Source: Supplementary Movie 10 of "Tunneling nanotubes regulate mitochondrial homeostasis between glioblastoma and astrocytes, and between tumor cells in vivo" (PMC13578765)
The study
The authors film cultured human glioblastoma cells to examine tunneling nanotubes (TNTs), thin membranous bridges between separate cells, and the behaviour of mitochondria in and around them. Other parts of the study use astrocytes and tumours in living mice.

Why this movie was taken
It belongs to a set examining TNTs of different cytoskeletal make-up. The cells appear to be the U251 line, untreated, in 2D culture, carrying mito-dsRED (mitochondria, red), LifeAct (actin filaments, blue) and GFP-tubulin (microtubules, green). Left: the three colours merged. Middle: mitochondria in grey, with a reddish tint on objects the authors annotated by hand, working both forward and backward in time; the tint is not a separate fluorescent signal. Right: the mitochondrial channel in red, with a white circle on the mitochondrion being followed. Spinning-disk confocal imaging, one frame every 2 min; the printed clock (hours:minutes) runs from 00:00 to 01:00. Scale bar 5 µm.

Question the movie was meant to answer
How does the circled mitochondrion move over the hour, and how does it relate to the mitochondria of the large cell in view?

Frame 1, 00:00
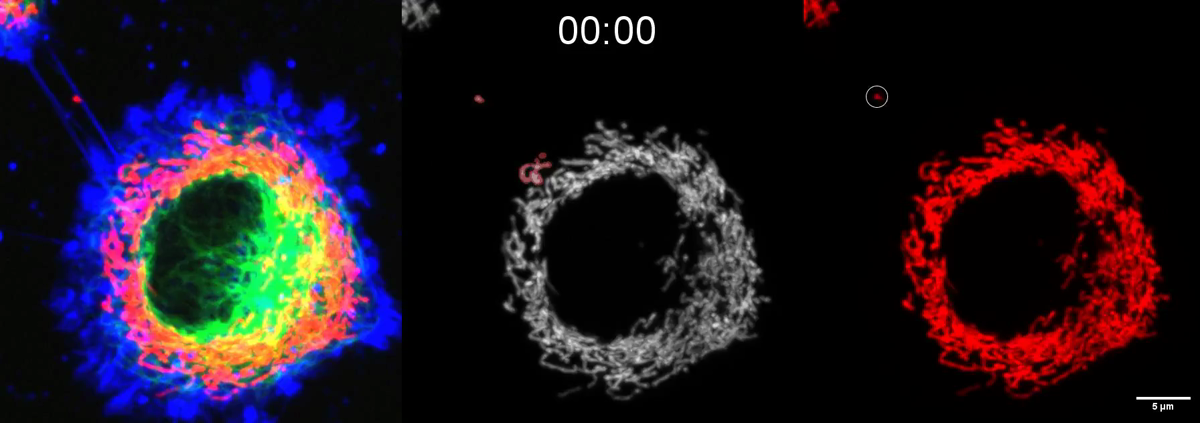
Two glioblastoma cells are linked by thin, straight, actin-rich bridges, and one of these carries a lone mitochondrion. TNTs are membrane tubes that can let organelles pass between separate cells. Long-range mitochondrial transport usually relies on kinesin and dynein motors on microtubules, whereas a tube containing only actin would need myosins, actin flow or another force. Both bridges show LifeAct but no evident GFP-tubulin, so they look actin-based, though a few faint microtubules could be missed.

The large cell keeps a dense, tubular mitochondrial network wrapped around its dark nucleus. Its microtubules are concentrated on one side of the nucleus, probably near the centrosome, while actin fills a ruffled or blebby margin largely free of mitochondria. The neighbour, only partly in view, has its own mitochondria.

The circled mitochondrion is a compact body, about 1 µm or less, isolated roughly midway between the two networks. Its origin and direction cannot be read from one frame. The authors have also marked a curled cluster at the large cell's edge, near the base of the bridges, which suggests a later relationship with the traveller. The hour should show whether it advances, stalls or reverses, and whether it meets that network; apparent contact alone would not prove fusion.

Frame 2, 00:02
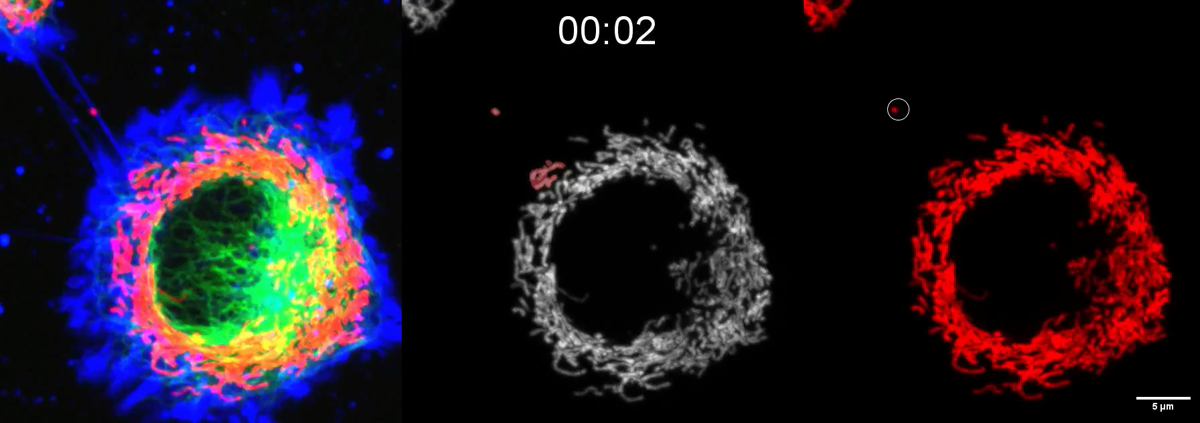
The lone mitochondrion is still inside the TNT and has probably taken a short step toward the large cell. Both cells shift the same way between frames, so nearly half of its apparent travel is shared drift. Measured against the large cell, it advances about 1.1 µm, and its gap to the marked cluster closes slightly, to just under 8 µm. Averaged over two minutes, that is much slower than a typical motor run on microtubules, though pauses or reversals between frames could hide faster steps. The bridge still shows LifeAct without clear GFP-tubulin, so myosin pulling or actin flow remains plausible, but one step cannot identify the force.

The large cell's mitochondria are also remodelling: the marked cluster refolds from an open curl into a tighter, looped group at the bridge-facing edge, without reaching toward the traveller. More microtubules and a thin mitochondrion now appear across the nucleus, perhaps because the focal plane shifted slightly.

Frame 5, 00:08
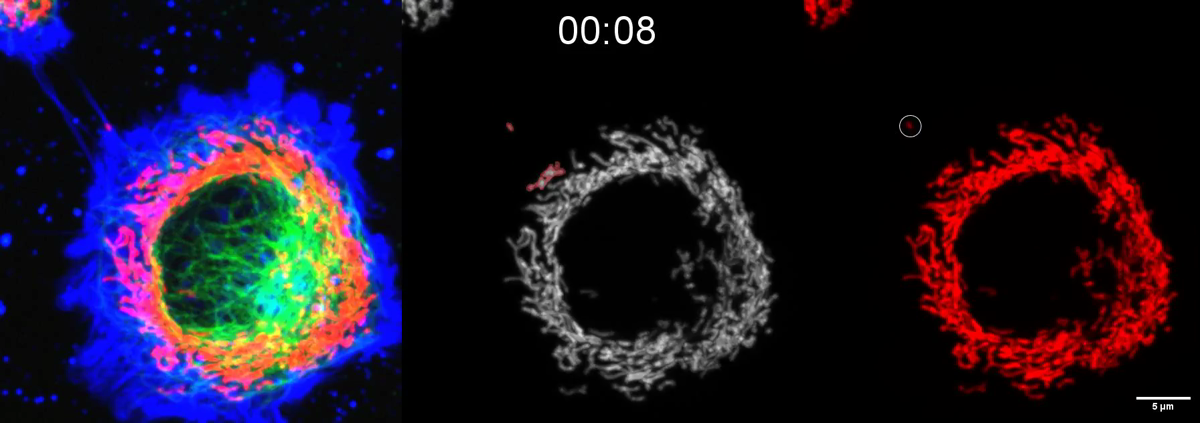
The lone mitochondrion is travelling along the TNT into the large cell, and this is now more than drift: it moves about 2 µm farther from the neighbour, which stays put, while the large cell itself shifts about 0.5 µm. It never steps back between frames, advancing roughly 0.8 µm in each of the first two intervals and about half that in the last. It now sits where the bridge meets the large cell's LifeAct-rich margin, about 6 µm from the centre of the marked cluster.

Progress relative to the large cell is slow, about 0.3 µm/min. Myosin-19 carries mitochondria on cellular actin at about 3 µm/min, but in runs of only about 0.4 µm [PMC9065997], so short runs with pauses, or drag by inward actin flow, could explain it. Speed alone cannot exclude microtubule motors: in a companion movie of this study, a mitochondrion in a tubulin-containing TNT averages only about 0.65 µm/min. The better evidence is that GFP-tubulin is still not evident in this bridge. From inside the large cell, however, fine microtubules now reach toward the bridge base, ending about 2 µm short of the traveller.

The organelle looks slightly elongated along the tube, perhaps squeezed. The marked mitochondria loosen into a slanted group without extending toward it, so the traveller does most of the approaching.

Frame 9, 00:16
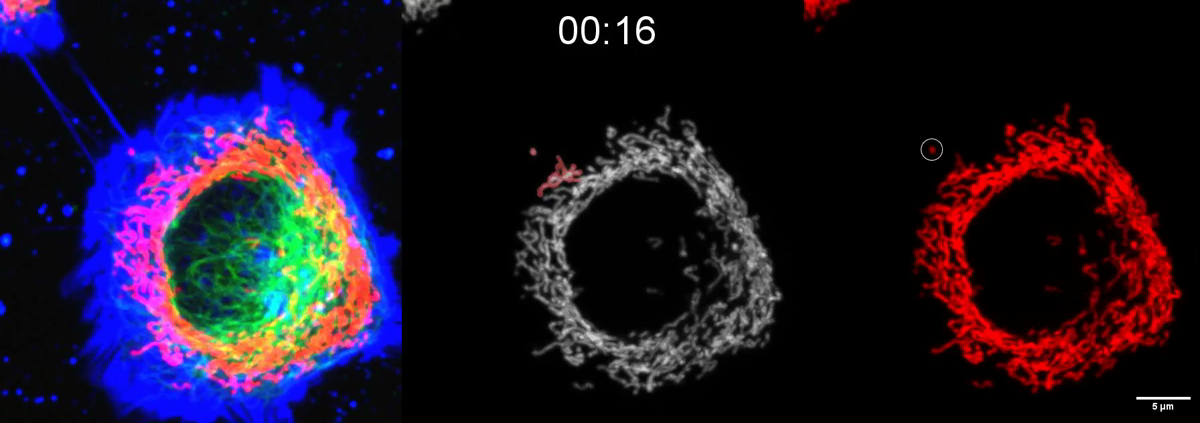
The TNT has delivered its mitochondrion to the large cell, and the cell's microtubules come out to meet it. The organelle leaves the base of the bridge and now appears inside the LifeAct-rich margin, not yet touching other mitochondria. A single projected view cannot exclude that it lies just above the margin. It moves inward at every interval, about 3.2 µm in all, of which the large cell's own shift accounts for roughly 0.5 µm. Its centre-to-centre distance from the marked cluster falls from about 6 to 3.5 µm.

The base did not hold it up, which weakens my earlier suggestion of resistance there. Its average speed relative to the cell is just under 0.4 µm/min, and its largest step, about 1.2 µm, falls between 00:10 and 00:12 as it enters. GFP-tubulin filaments from the large cell point at the bridge base, end about 0.7 µm from the organelle at 00:12, and reach it within the resolution of the image by 00:16. Inside the cell it may therefore be passing from actin-based transport to microtubules, perhaps captured by dynein, although overlap does not show which motor pulls and cortical actin flow could still carry it. It also looks rounder, perhaps because it is no longer squeezed by the tube.

The marked mitochondria meanwhile open into a branched group whose outer tips stop about 2 µm short. There is no contact yet, and both bridges persist.

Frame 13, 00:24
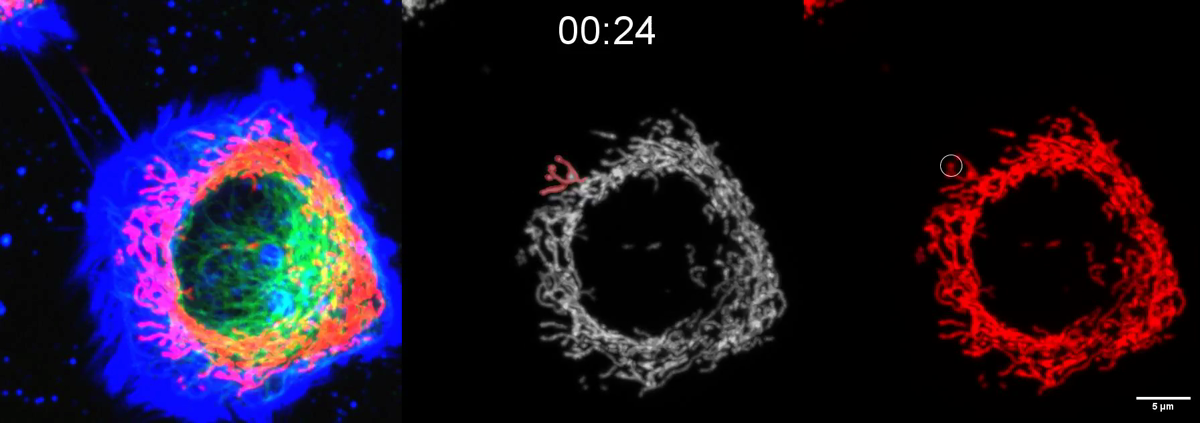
The travelling mitochondrion closes in on the large cell's network and makes its first apparent contact only at 00:24. At 00:18 a clear gap separates it from the marked branches. At 00:20 and 00:22 it hovers just off the tip of a forked tubule, still a distinct body with a dim gap, and at 00:24 the body and one tip run together with no resolvable gap. This could be docking, the step before fusion, but one frame of contact could also be a crossing or tethering below the resolution. Fusion would normally need mitofusins for the outer membranes and OPA1 for the inner. With mito-dsRED in both partners, matrix mixing cannot be seen.

Throughout this approach the organelle overlaps GFP-tubulin filaments that arch out from the large cell, so microtubule motors could now be bringing it in. Its largest step, just over 0.8 µm, comes between 00:16 and 00:18; later steps are about 0.5–0.6 µm, of which the large cell's shift explains only a small part.

From 00:22 a faint second mito-dsRED spot appears in a bridge near the neighbour, possibly another mitochondrion starting across; its direction is not yet clear.

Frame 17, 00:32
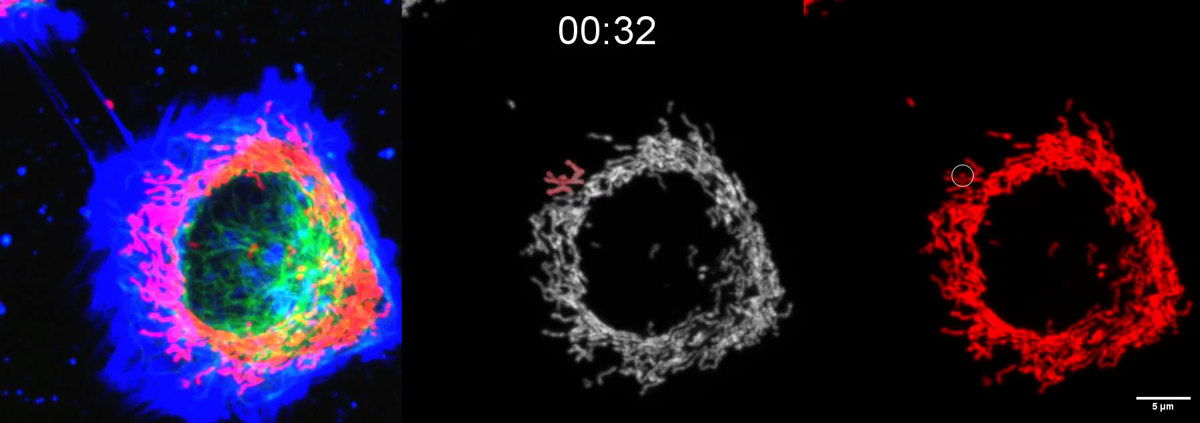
The delivered mitochondrion is now nested among the large cell's mitochondria but remains a separate body for most of this interval, so fusion has not yet clearly happened. The contact of 00:24 does not hold: from 00:26 to 00:30 a dim gap parts the body from the arms of the fork as it slips between them, and by 00:32 it rests against the lower arm, still discernible as a bump. Brief touching followed by separation fits tethering or a crossing better than completed fusion, though a transient fusion cannot be excluded. It moves inward about 1.4 µm, of which the cell's own shift explains only about a fifth, so it is still being moved within the cell while the fork reshapes around it.

The TNT is meanwhile carrying a second mitochondrion the same way, which settles the direction left open earlier. The faint spot brightens, probably as it comes into focus, and advances about 1 µm per interval without reversing, covering roughly 4 µm while the neighbour stays nearly still. At 0.5 µm/min it is somewhat faster than the first but still slow and steady, along a bridge with LifeAct and no clear GFP-tubulin. Actin-based transport, used repeatedly, is therefore likely.

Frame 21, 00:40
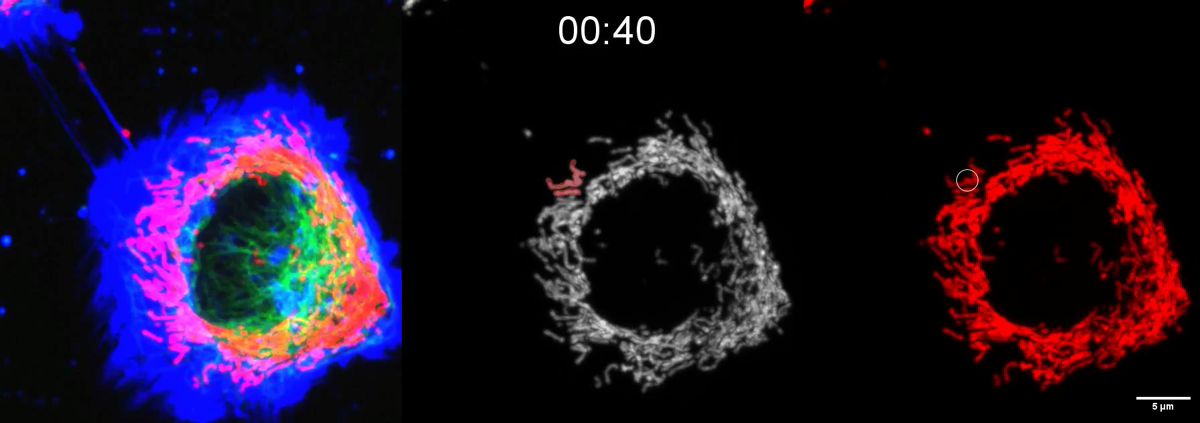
The first mitochondrion now merges with the large cell's network, which fits fusion. At 00:34 and 00:36 it is still a small oval lying along a marked arm; by 00:38 the two have become one continuous tubule with a bright bulge where the oval was, and they stay continuous at 00:40. Its circled position shifts about 0.7 µm inward while the cell barely moves. The bulge may be its matrix not yet spread along the tubule, or two mitochondria overlapping; a shared matrix marker cannot separate these.

The TNT is still working as a one-way route: the second mitochondrion moves another 3 µm or so toward the large cell, ending under 2 µm from the base of the bridge. Its first two steps are about 0.9 µm, then about 0.7 and 0.6 µm, without reversal. The first traveller also slowed briefly near the base, so dense actin there may hinder cargo after all, but brief delays are hard to tell from sampling error.

A third, faint mito-dsRED body is traceable from 00:36 closer to the neighbour and advances about 1 µm the same way by 00:40. It is probably another mitochondrion, which would make this a spaced series of organelles. GFP-tubulin is still not evident in the bridge, consistent with repeated actin-based transport.

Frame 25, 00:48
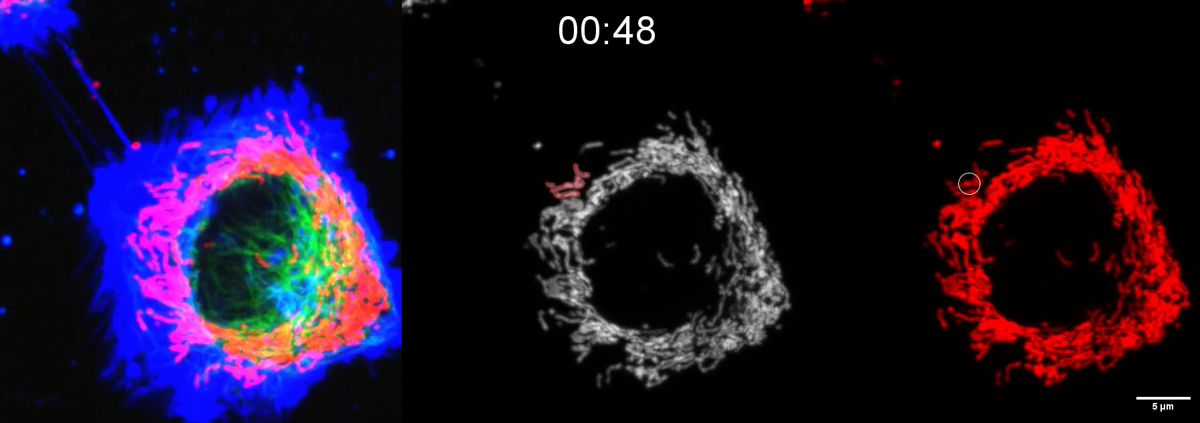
The TNT is delivering its second mitochondrion to the large cell's edge, where transport slows. This organelle advances only about 1.5 µm in eight minutes, in steps of about 0.4–0.5 µm, roughly half its earlier pace, and ends against the LifeAct-rich margin. A sustained slowdown, beginning with the shorter step before 00:40, fits cargo meeting denser actin or a tighter entry better than sampling error. Another possibility is that nothing comes to collect it: the first traveller met microtubules as it entered, whereas the nearest resolvable GFP-tubulin filament now ends about 3 µm away, although that signal has dimmed by about a quarter and faint filaments could be missed. It has not clearly entered the cell.

Behind it, the third mito-dsRED body also moves inward, about 2 µm. A fainter companion just ahead of it is clear from 00:44, so it looks like a close pair, either two small mitochondria or parts of one organelle coming into focus. Another faint body appears nearer the neighbour from about 00:44. With no reversals visible, this supports a repeated, directional supply along actin, still without evident GFP-tubulin.

The first mitochondrion shifts only about 0.4 µm with its marked group, whose arms rearrange slightly; the bright bulge stays continuous with its tubule and no separate body re-emerges.

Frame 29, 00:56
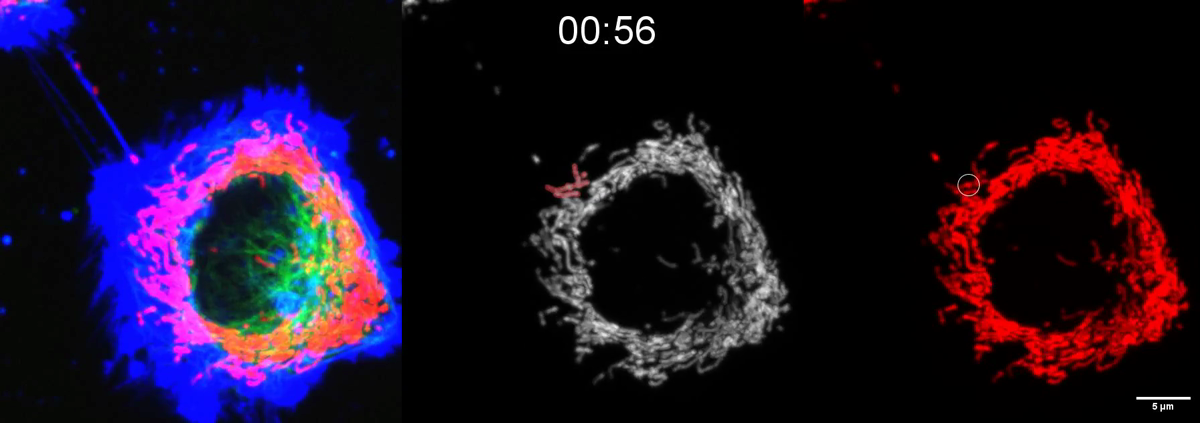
The second mitochondrion is now passing through the TNT's base into the large cell's edge, where actin is dense. It advances about 1.3 µm in eight minutes, slightly slower than before, and from 00:54 stretches along the tube axis, perhaps because the narrow mouth squeezes it or something pulls its leading end. It overlaps the LifeAct-rich margin but remains roughly 2.5–3 µm short of the marked network, and no GFP-tubulin filament is resolved reaching it, so the first traveller's meeting with microtubules and docking are not yet repeated.

The bodies behind it nearly stall. They advance until 00:52, then both slip back about 0.4 µm toward the neighbour, leaving net gains of about 0.6 µm or less. The cells themselves shift by less than 0.1 µm in those minutes, so cell drift does not explain it. The two may be carried back by a stretch of tube, or by its actin, shifting under them, or pulled back by motors. Because the leader continues while they retreat, a single uniform actin conveyor along the bridge seems less likely; separate myosin pulling or locally varying flow would fit better. The third body's two parts now overlap too closely to distinguish.

The first mitochondrion stays with the marked group, which rearranges only slightly, supporting stable incorporation.

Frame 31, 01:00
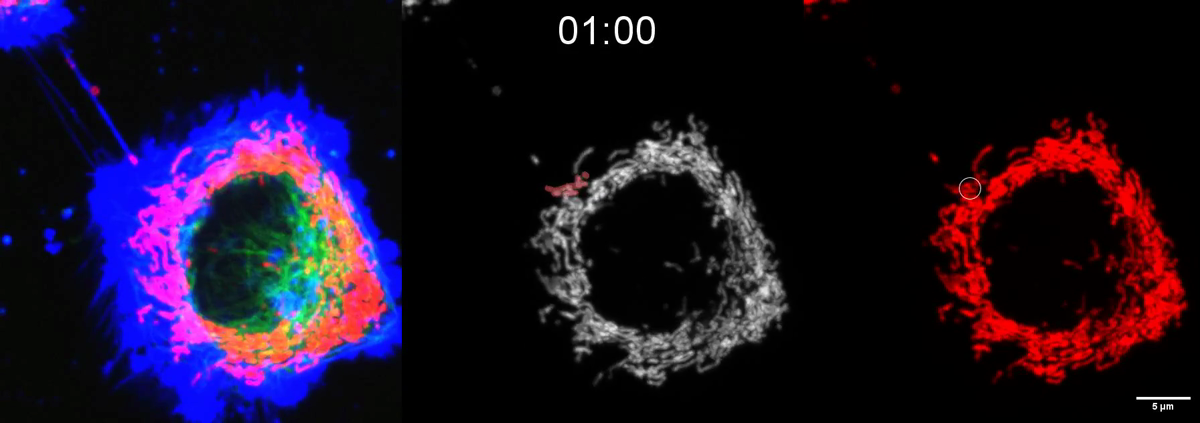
The TNT's traffic has all but stopped. The second mitochondrion shows no measurable advance from the tube mouth, still roughly 2.5–3 µm short of the marked network, and the third body also holds its position. The third now looks rounder, either swelling and bulging the tube or slightly defocused. The trailing body fades and slips back about 0.5 µm toward the neighbour while the third stays put. Shared drift therefore does not readily explain it, and my earlier "one-way route" holds only on average. Halting and reversing separately fits local myosin forces or tethering better than a uniform actin flow.

The first mitochondrion stays with the marked group, whose centre shifts only a few tenths of a micrometre as it flattens. The network around it keeps exchanging connections: a neighbouring curved tubule meets the tip of the group's upright arm end to end at 00:58, and at 01:00 the two form one continuous curve, which explains why the arm drops out of the marked outline. Over the hour, then, one mitochondrion crossed slowly, lay for minutes among the large cell's mitochondria and then merged with them, probably by fusion, although a single matrix marker cannot prove content mixing.

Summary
Two glioblastoma cells are joined by thin TNTs that show LifeAct without evident GFP-tubulin. One carries small mitochondria slowly toward the large cell. The first, midway along at 00:00, reaches the base by 00:08 and lies within the actin-rich margin by 00:16. It moves at about 0.3–0.4 µm/min with no visible reversal; myosin or actin flow probably moves it in the tube. As it enters, microtubules from the large cell reach out to it, within about 0.7 µm at 00:12 and touching at the image's resolution by 00:16. It first appears to touch a marked mitochondrial branch at 00:24, is separate again at 00:26–00:30, and only from 00:38 is it continuous with a marked tubule, staying so to 01:00. This fits fusion, which normally needs mitofusins and OPA1.

More mito-dsRED bodies follow from 00:22. The second advances at about 0.5 µm/min, slows near the base from about 00:40 and halts at the tube mouth by 01:00, still 2.5–3 µm from the marked network. Those behind it slip back about 0.4 µm after 00:52, and the rearmost slips again by 01:00.

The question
The circled mitochondrion moves along the TNT into the large cell, then joins its network at the bridge-facing edge. Frames 00:00–00:16 show the approach and entry, 00:18–00:24 the closing of the last gap, 00:26–00:36 a body lying among the branches but still distinguishable, and 00:38–01:00 its continuity with them.

The movie answers clearly how it moves and that it ends as part of this network. It answers only partly whether it fuses: both partners carry mito-dsRED, so matrix mixing cannot be seen, and after 00:38 its identity rests on a bright bulge and the authors' tracking. Its origin in the neighbour is inferred, since it was already in the bridge at 00:00.

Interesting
First, several mitochondria follow one another along the same bridge, then stall and shift separately. Local myosin forces or tethers might act on each, rather than one uniform actin flow. Slow speed alone does not identify the track, since a mitochondrion in a tubulin-containing TNT of this study averages only about 0.65 µm/min. The sequence is clear; the mechanism is uncertain. Faster imaging with actin speckles and myosin inhibition would test it.

Second, the first mitochondrion is met by microtubules at the tube mouth and goes in, whereas the second slows, stretches and halts there with no resolvable GFP-tubulin nearer than about 2.4 µm. A handover from actin to microtubules might decide which cargo enters; a narrow or actin-dense mouth is the alternative. The contrast is visible but rests on two organelles, and GFP-tubulin dims by about a third over the hour. Imaging growing microtubule ends, or local microtubule disruption, could test this.

Third, the first mitochondrion takes about 14 minutes from first contact to lasting continuity, with a separation between. Incoming mitochondria might touch repeatedly before fusing, or the first contact was only a crossing. Confidence is moderate, because a projection can hide differences in depth. Photoactivatable matrix labels in donors, imaged faster in three dimensions, would date the mixing.

